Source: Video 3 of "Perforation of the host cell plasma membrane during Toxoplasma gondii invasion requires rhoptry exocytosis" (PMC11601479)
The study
The authors film living T. gondii parasites on cultured human foreskin fibroblasts, using fast two-colour fluorescence imaging and patch-clamp recording, to study the host plasma membrane during early contact and how this depends on parasite secretion.

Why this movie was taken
It is a close-up of individual parasites on a host cell loaded with a calcium indicator (green, brighter when calcium rises; Fluo-4 if this is Video 3, Cal-520 if it is Video 4 or 5). Before filming, parasites were coated with a fluorescent antibody against the surface protein SAG1 (red). The parasite strain is not stated for this clip. Single merged panel, widefield, about 35–36 °C; about 0.08 s per frame, about 40 s in all, clock printed. Scale bar 2 µm.

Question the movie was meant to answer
How does the green indicator signal behave, in the host cell and at the parasite, while the two interact, and where and when does any change occur?

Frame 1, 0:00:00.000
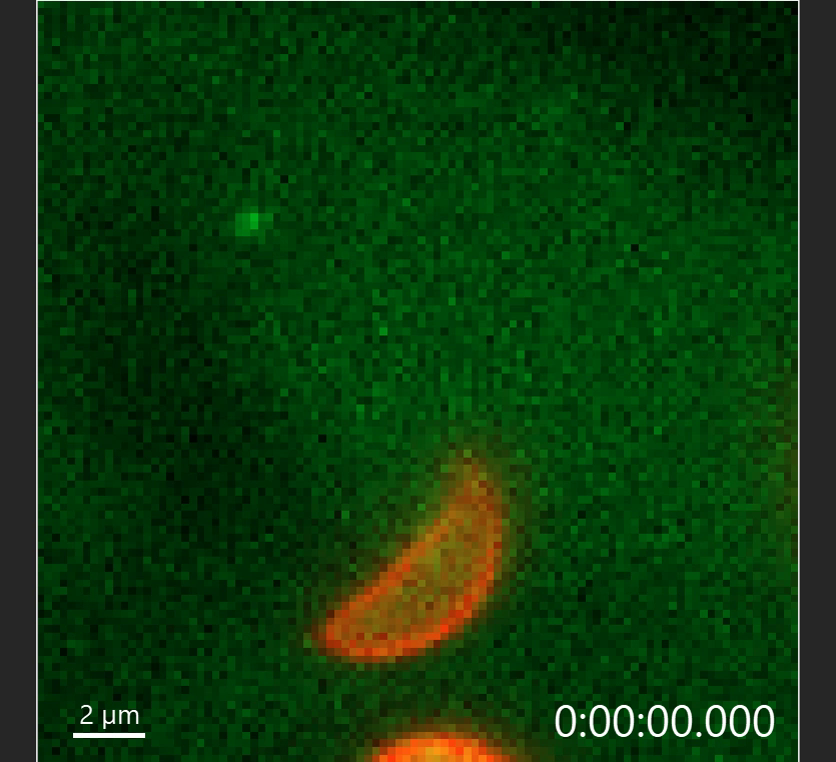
The system is a *Toxoplasma* tachyzoite meeting a human fibroblast. The parasite is an approximately 7 µm crescent coated with the GPI-anchored protein SAG1, so antibody applied beforehand marks its outer membrane. From other work, a parasite's own calcium rises trigger microneme secretion, which supplies adhesins for attachment and gliding. Rhoptries then discharge from the apical tip into the host, supplying proteins for the moving junction through which the parasite enters. By its place among the study's videos this is probably Video 2, a parasite depleted of NdP1 on a Fluo-4-loaded host; NdP1 belongs to a protein group required for rhoptry exocytosis (PMC9670195), so that second step may be impaired. The fibroblast normally holds its cytosolic calcium near 100 nM against millimolar levels outside, so even a brief breach of its membrane should let calcium in and brighten the indicator first at that spot. Release from host stores would be an alternative source.

At the start, the host appears to be at rest: its indicator signal is dim, with gradual unevenness that probably reflects cell thickness, and no focus of calcium stands out at the parasite's tip. The isolated bright speck away from it is probably dye held in an organelle. SAG1 outlines the whole crescent, so there is no sign of entry yet. The tapered, fainter end may be the apical tip or simply tilted out of focus. Indicator-channel signal over the parasite body could be loaded dye, underlying host or spectral overlap. A second, very brightly labelled parasite lies at one edge of the field and a third is just visible as haze at another.

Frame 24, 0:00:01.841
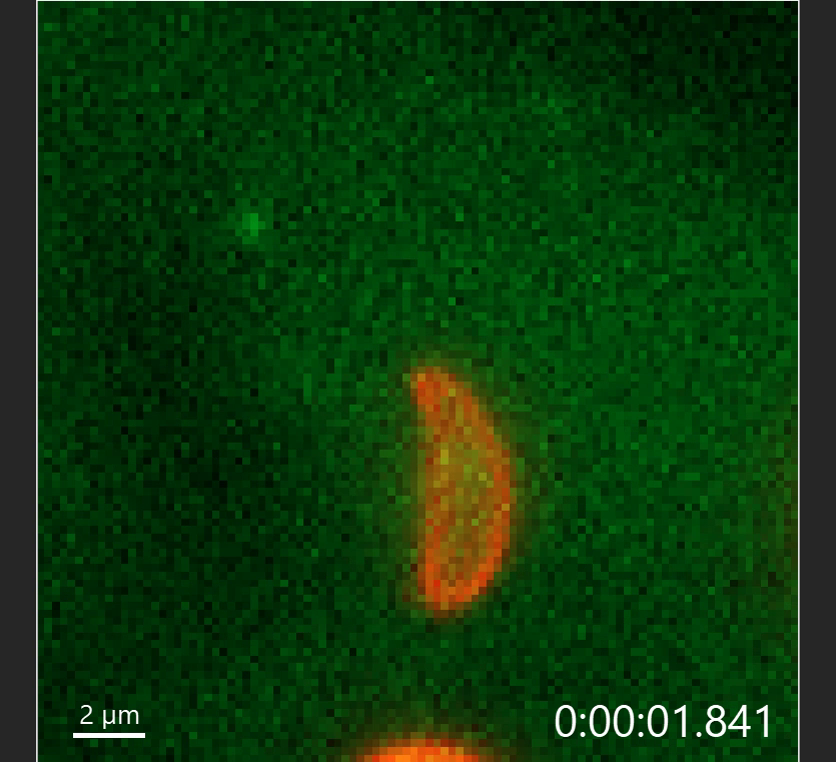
The parasite is gliding: in under two seconds it slides along its own curve, its narrow end advancing about 2.5-3 µm (roughly 1.5 µm/s) while the body turns by about 40° and the broad end follows round. That steady, curved advance without body beating matches circular gliding and is unlike passive drift. From other work, MyoA beneath the parasite membrane drives actin and bound adhesins such as MIC2 rearward, pushing the cell forward. Because the narrow end leads, it is probably apical. It also becomes sharply SAG1-outlined, so its earlier faintness was probably tilt out of focus.

SAG1 still encloses the whole parasite, with no constriction or lost coat to suggest entry. The fibroblast's indicator signal stays low, without a focus at the leading tip, so gliding contact alone has not visibly raised host calcium. The indicator-channel signal within the parasite travels with it, favouring parasite dye or spectral overlap over underlying host, although this does not establish its calcium level.

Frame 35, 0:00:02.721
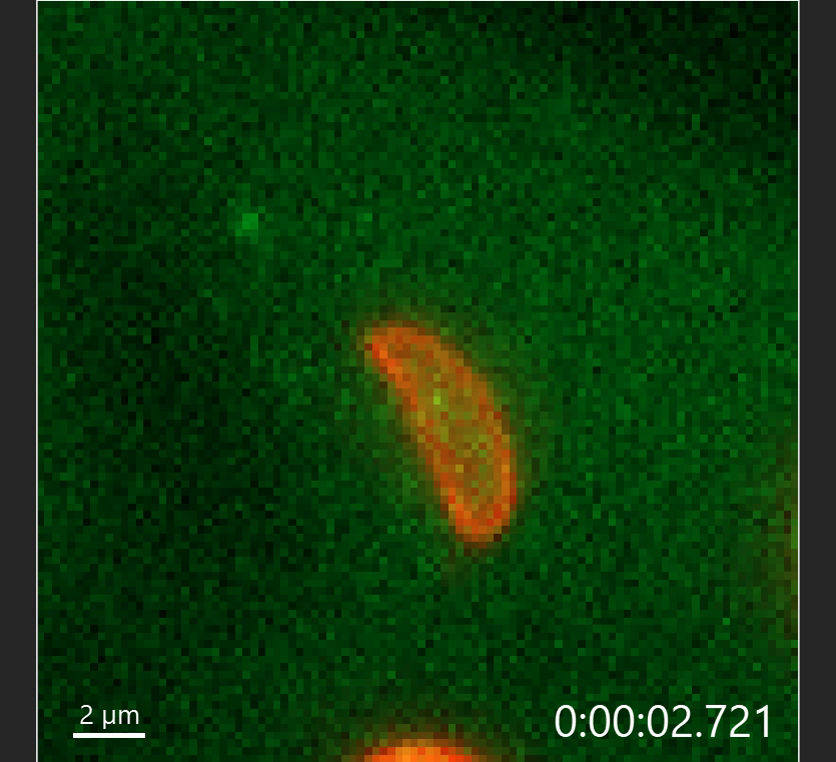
The parasite keeps gliding on the same curved path. In 0.9 s its narrow leading end advances about 1.7 µm, roughly 2 µm/s, and its long axis turns another 20° or so, about the same turning rate as before. The rear follows continuously and the body keeps its length, so the motor appears to be pulling smoothly, without stalling or stretching against a fixed attachment. This supports the narrow end being apical.

A faint SAG1-positive wisp now lies just behind the rear pole. In other work, gliding tachyzoites shed SAG1-bearing membrane trails as adhesins are carried rearward and cleaved. This could be the start of such a trail, but it is close to background and might be out-of-focus membrane.

The SAG1 coat still surrounds the parasite with no constriction, and the fibroblast shows no calcium rise near the tip or elsewhere. Indicator-channel signal within the parasite varies only at noise level, so there is no evidence yet of host membrane breach or a change in parasite calcium.

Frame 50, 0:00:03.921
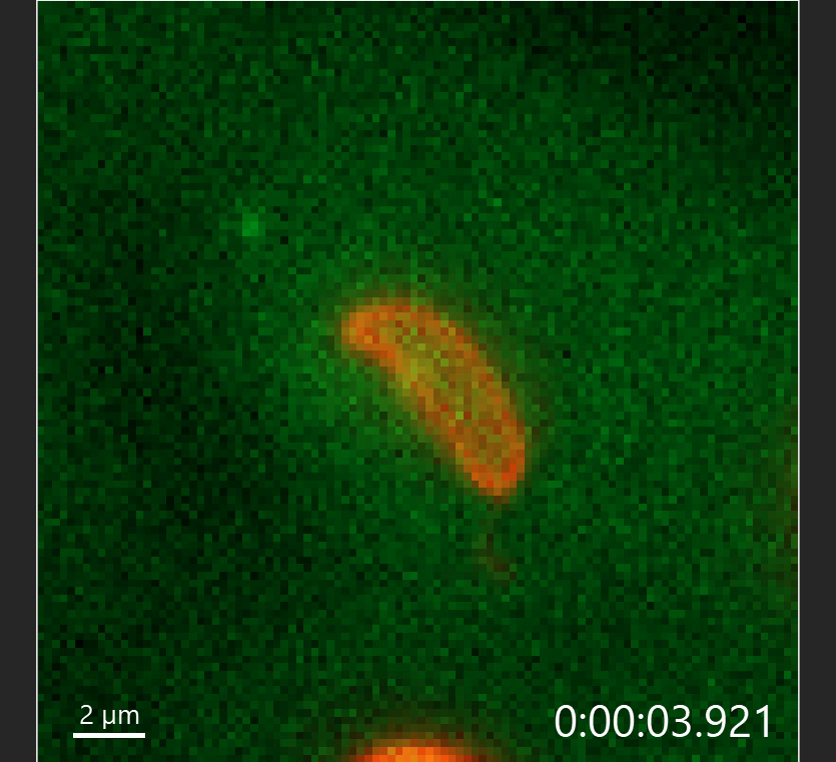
The fibroblast now shows its first clear local calcium rise, beside the parasite's leading, probably apical, end. Its indicator signal was still flat there at 3.68 s but by 3.92 s forms a diffuse halo around the tip and along the adjoining concave flank, fading over a few µm while distant cytoplasm stays dim. This pattern suggests a local source from which calcium spreads as it is buffered. Entry through a small opening in the host membrane would explain it, perhaps caused by apical secretion, but local store release remains possible.

The parasite had already slowed: most of its advance came before about 3.4 s, and its tip then crept forward, so braking preceded the visible calcium rise. Firmer apical attachment could explain this order. SAG1 still surrounds the whole body without constriction, so entry has not visibly begun.

The wisp is now a flexible SAG1-positive strand extending about 2 µm behind the rear pole, strengthening the case for shed or tethered surface membrane.

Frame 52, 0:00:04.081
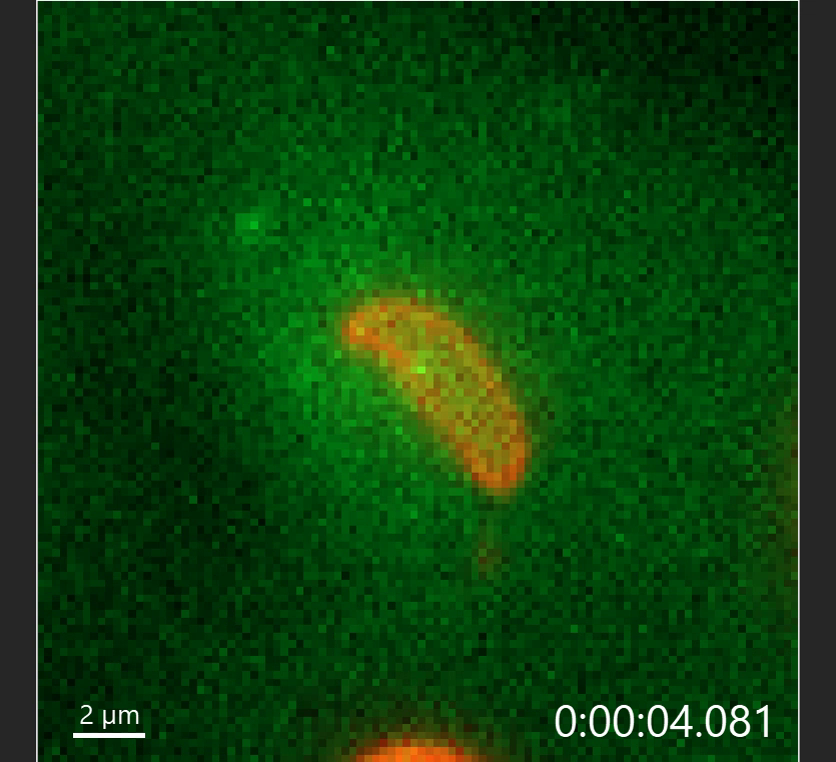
The fibroblast's calcium rise is growing and spreading, so the source probably stayed active beyond the first puff. Within 0.16 s the indicator halo brightens frame by frame: it roughly triples its increase close to the contact, still holds about half that increase 5 µm away, and is detectable 6-7 µm out, past the bright speck, while more distant cytoplasm changes much less. That is quick for calcium-bound dye spreading from a point. A source several µm wide along the contact could account for it, and amplification by host store release is not excluded. The signal is strongest ahead of the tip and along the concave flank. This fits an opening near the apical contact, although host thickness may skew the shape.

Indicator signal over the parasite body rises too. Widefield light from host cytoplasm beneath could explain this, so it need not mean parasite calcium has risen.

The tip stays essentially in place while the calcium spreads, supporting firm apical attachment. SAG1 still surrounds the body without constriction, so the host calcium response is developing before any visible entry.

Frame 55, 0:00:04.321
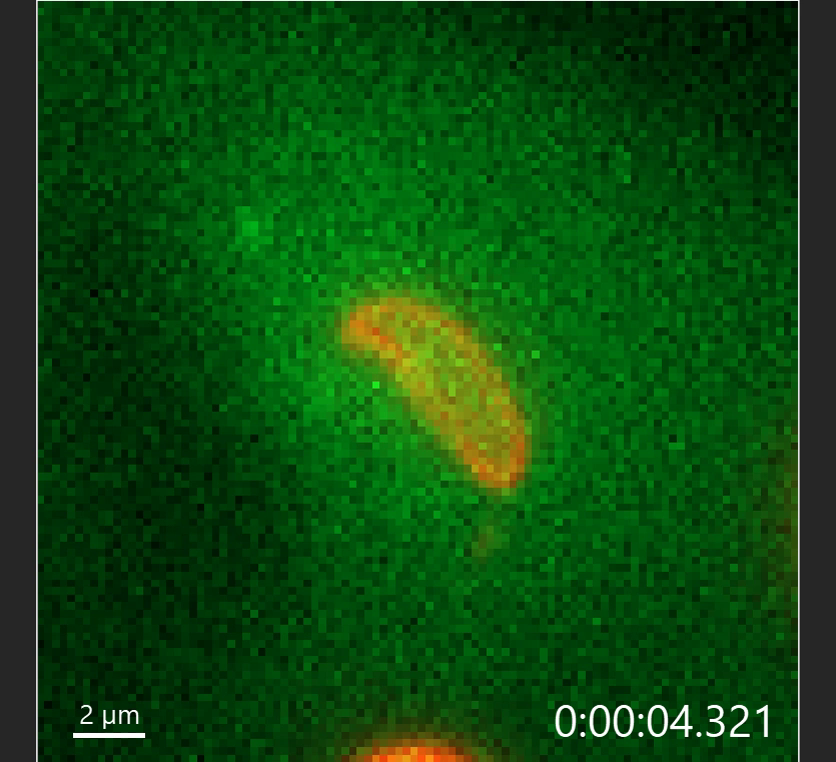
The fibroblast's calcium is now spreading well beyond the contact site into the surrounding cytoplasm. Over 0.24 s the indicator keeps rising beside the tip and concave flank, by about a quarter of its earlier increase, and more than doubles its increase 7-10 µm away, so the gradient flattens while the peak still climbs. Diffusion alone should lower the peak as it spreads. A rising peak with a wider halo means more total signal, so calcium was still being added, either through a membrane opening or from stores. A clear rise has reached about 10 µm within 0.4 s of onset, faster than calcium-bound dye would usually diffuse that far. Store release joining in, a broad source, or dye near its ceiling close to the contact, which would flatten the gradient, could each contribute.

The spread is lopsided: cytoplasm beyond the concave side stays dark, probably because the fibroblast is thin or ends there.

The parasite holds its place and curvature, its SAG1 outline unbroken, so the response still precedes visible entry. The trailing SAG1-positive strand draws slightly nearer the rear pole, suggesting flexible, tethered membrane. The modest signal increase over the body still fits underlying host calcium.

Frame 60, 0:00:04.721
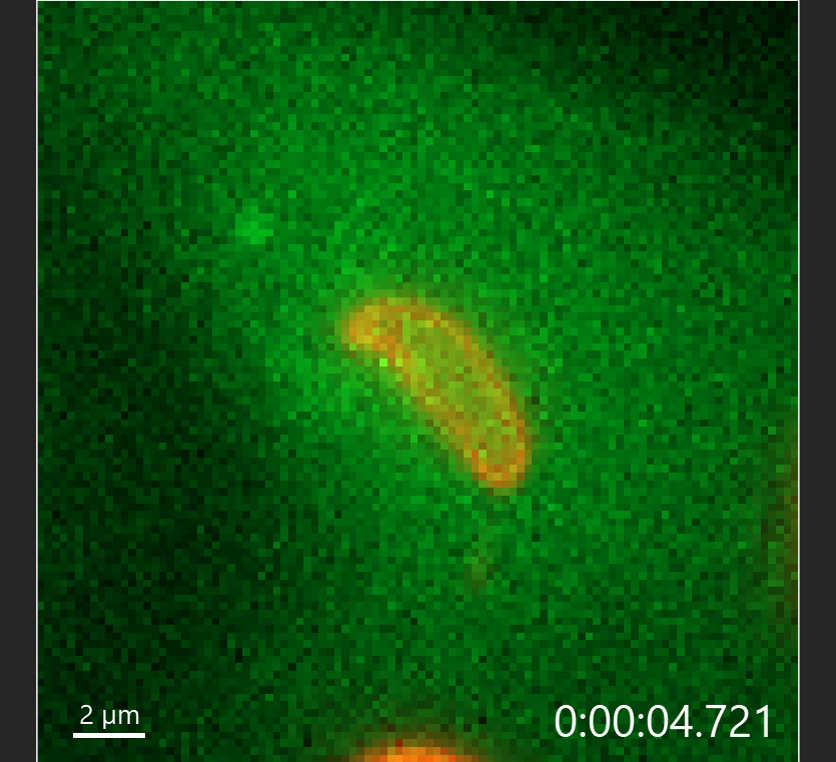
The fibroblast's calcium transient is shifting from a local halo to a rise across almost all of the cell in view. Over 0.4 s the indicator brightens in cytoplasm well ahead of the tip, along the convex flank and around the parasite's rear, while the signal beside the tip and concave flank roughly plateaus at about twice its starting brightness. No sharp front travels outward, but a clear rise now extends past 12 µm within 0.8 s of onset. A gradient this shallow, this early, fits poorly with calcium-bound dye diffusing from one point. Host store release may therefore be helping, but the plateau near the tip might also be the dye approaching its ceiling, which would hide a steeper gradient; with the dark background removed the rise is nearer three- to fourfold, so saturation cannot be set aside. Either way, near-tip signal holding up despite outward loss suggests calcium is still being supplied.

The dark region beyond the concave side still barely responds, strengthening the idea that the fibroblast is thin or ends there.

The parasite stays anchored, with SAG1 enclosing its whole body and no constriction, so entry has not visibly begun. The SAG1-positive strand swings about 0.8 µm farther from the rear pole, so its earlier approach was probably just flexing, not retraction.

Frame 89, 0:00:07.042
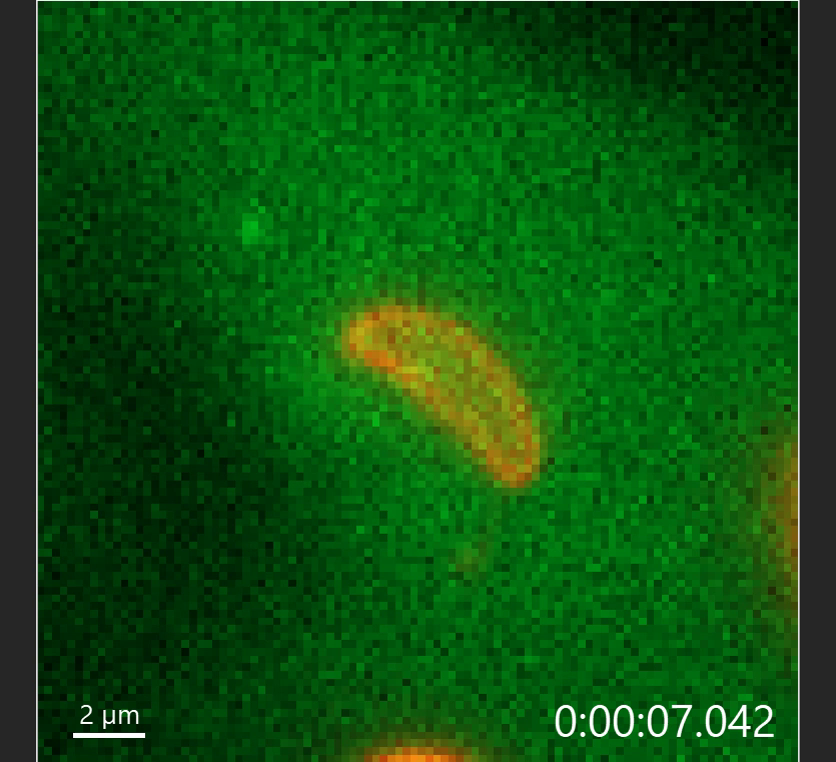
The fibroblast's calcium transient reaches its peak across the whole visible cell and starts to subside. The indicator peaks beside the concave flank at about 5.4 s and within roughly half a second everywhere else, ahead of the tip, beyond the convex flank and behind the rear. It then falls in all these places together, losing about a quarter to a third of the rise by 7 s. Calcium entry or release near the contact has therefore probably slowed or stopped, and because no region gains while another loses, removal rather than simple evening-out now dominates. A small opening that resealed would fit, as would store release ending. Pumps (PMCA, SERCA) and mitochondria probably do the clearing, but the signal remains well above its starting level, and dye bleaching could contribute slightly to the fading.

Indicator signal over the parasite body falls in parallel, which supports underlying host light as a contributor, although falling parasite calcium is not excluded.

The parasite stays essentially parked, its rear swinging only about 0.5 µm while the tip barely shifts. SAG1 remains continuous and unconstricted, so the host response rises and begins to decay without visible entry.

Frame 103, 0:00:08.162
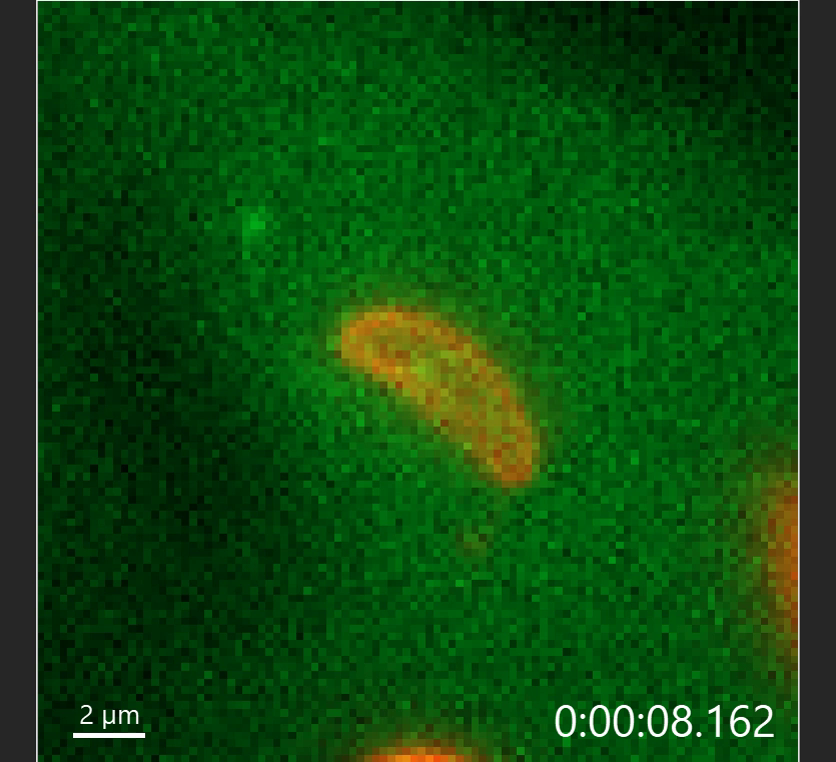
The fibroblast keeps clearing calcium across the whole region. Over 1.1 s the indicator dims gradually ahead of the tip, along the convex flank and around the rear alike, and is now down to about half of its peak rise. Diffusion alone would move signal outward rather than lower it everywhere, so removal by pumps and mitochondria, or escape into cell parts outside the field, outweighs supply, with bleaching a minor contributor. The slowest place to fade is along the concave flank near the tip, which could be residual calcium, a weak remaining leak or light scattered from the parasite. No second puff appears, consistent with a source that has closed or nearly so.

The parasite stays parked, its tip shifting only about 0.2-0.3 µm, and its SAG1 outline remains unconstricted, so one transient has not led promptly to entry. The strand's far end flexes about 0.5 µm nearer the rear. Meanwhile the neighbouring parasite at the field's edge moves about 1 µm, probably gliding, without a local calcium rise beside it.

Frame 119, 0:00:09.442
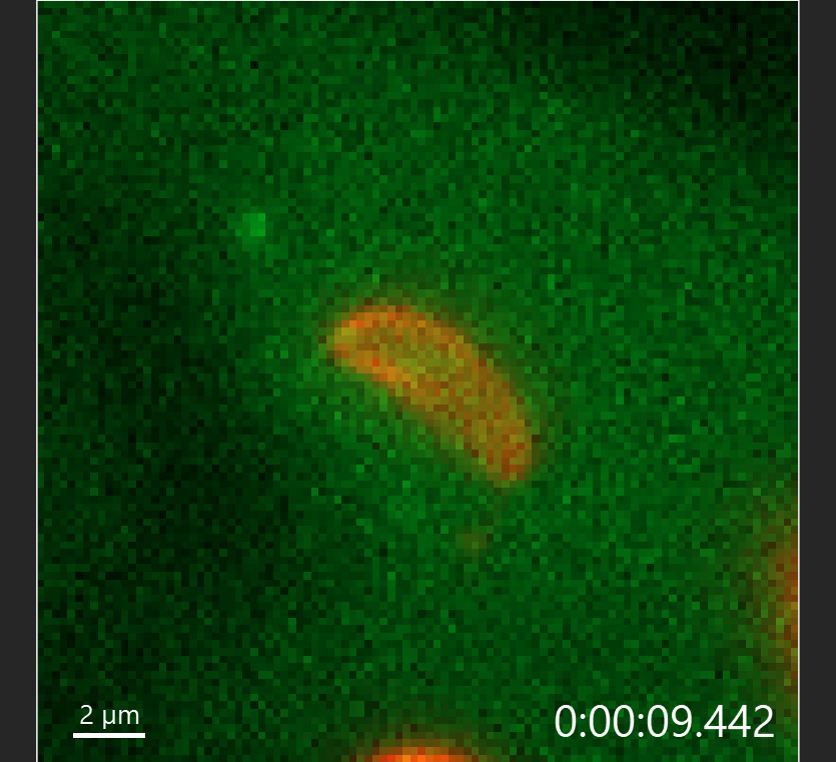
The fibroblast keeps clearing calcium. Over 1.3 s the indicator dims evenly ahead of the tip, along the convex flank and around the rear, with no new focus in the host cytoplasm. Pumps and mitochondria probably still outpace any remaining influx. The faint glow along the concave flank near the tip also weakens but outlasts the rest. A residual leak is therefore not excluded, though scattered parasite light could contribute.

As the host glow fades, a small, dim focus of indicator signal becomes resolved at the parasite's very tip from about 8 s. It was not there before the transient, when the tip's SAG1 was at least as bright, so label spill-over does not explain it. It could be indicator or calcium held at the apical contact, host-derived dye taken into or stuck to the apex, or a rise inside the parasite's own tip; the movie does not separate these. Its appearance at the leading end strengthens the case that this end is apical.

The parasite, nearly parked since the transient began, creeps forward about 0.3 µm. The SAG1 outline has no constriction, so entry is still not visible. Indicator signal over the body falls with the host's, again fitting underlying host light.

The SAG1-positive strand stays behind the rear pole, flexing back and forth, while the neighbouring parasite slips farther out of the field.

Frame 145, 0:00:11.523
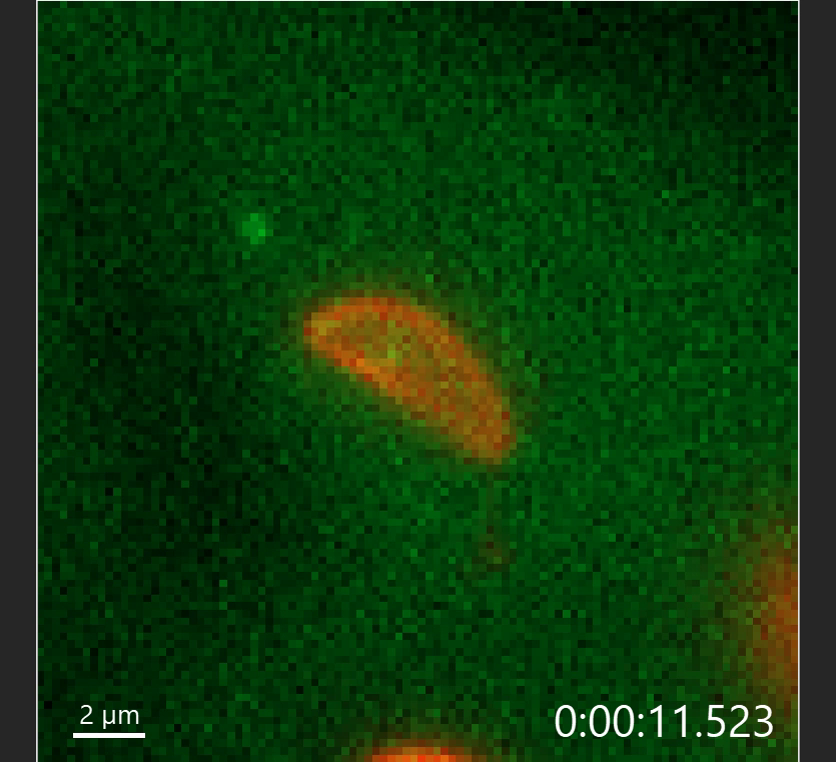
The parasite is moving forward again after its long pause, with no fresh calcium rise in the host. From about 10 s the tip and rear advance together by roughly 0.7 µm, while the bright host speck stays put. At about 0.4 µm/s this is several times slower than the initial glide. The motor probably still pulls against partial adhesion, so the earlier attachment was not a fixed lock. The concave side straightens and the body looks broader, perhaps from rolling about its long axis.

The fibroblast's indicator keeps dimming around the parasite, and the flank glow shrinks further, consistent with continued calcium clearance and a source that has closed. Some bleaching may contribute.

SAG1 encloses the parasite without constriction, and no part of it loses its coat, so this looks like slow gliding rather than entry. The SAG1-positive strand now spans about 2.5 µm behind the rear pole, its far end flexing as the body pulls ahead. It has probably straightened or been drawn out, as expected of tethered membrane.

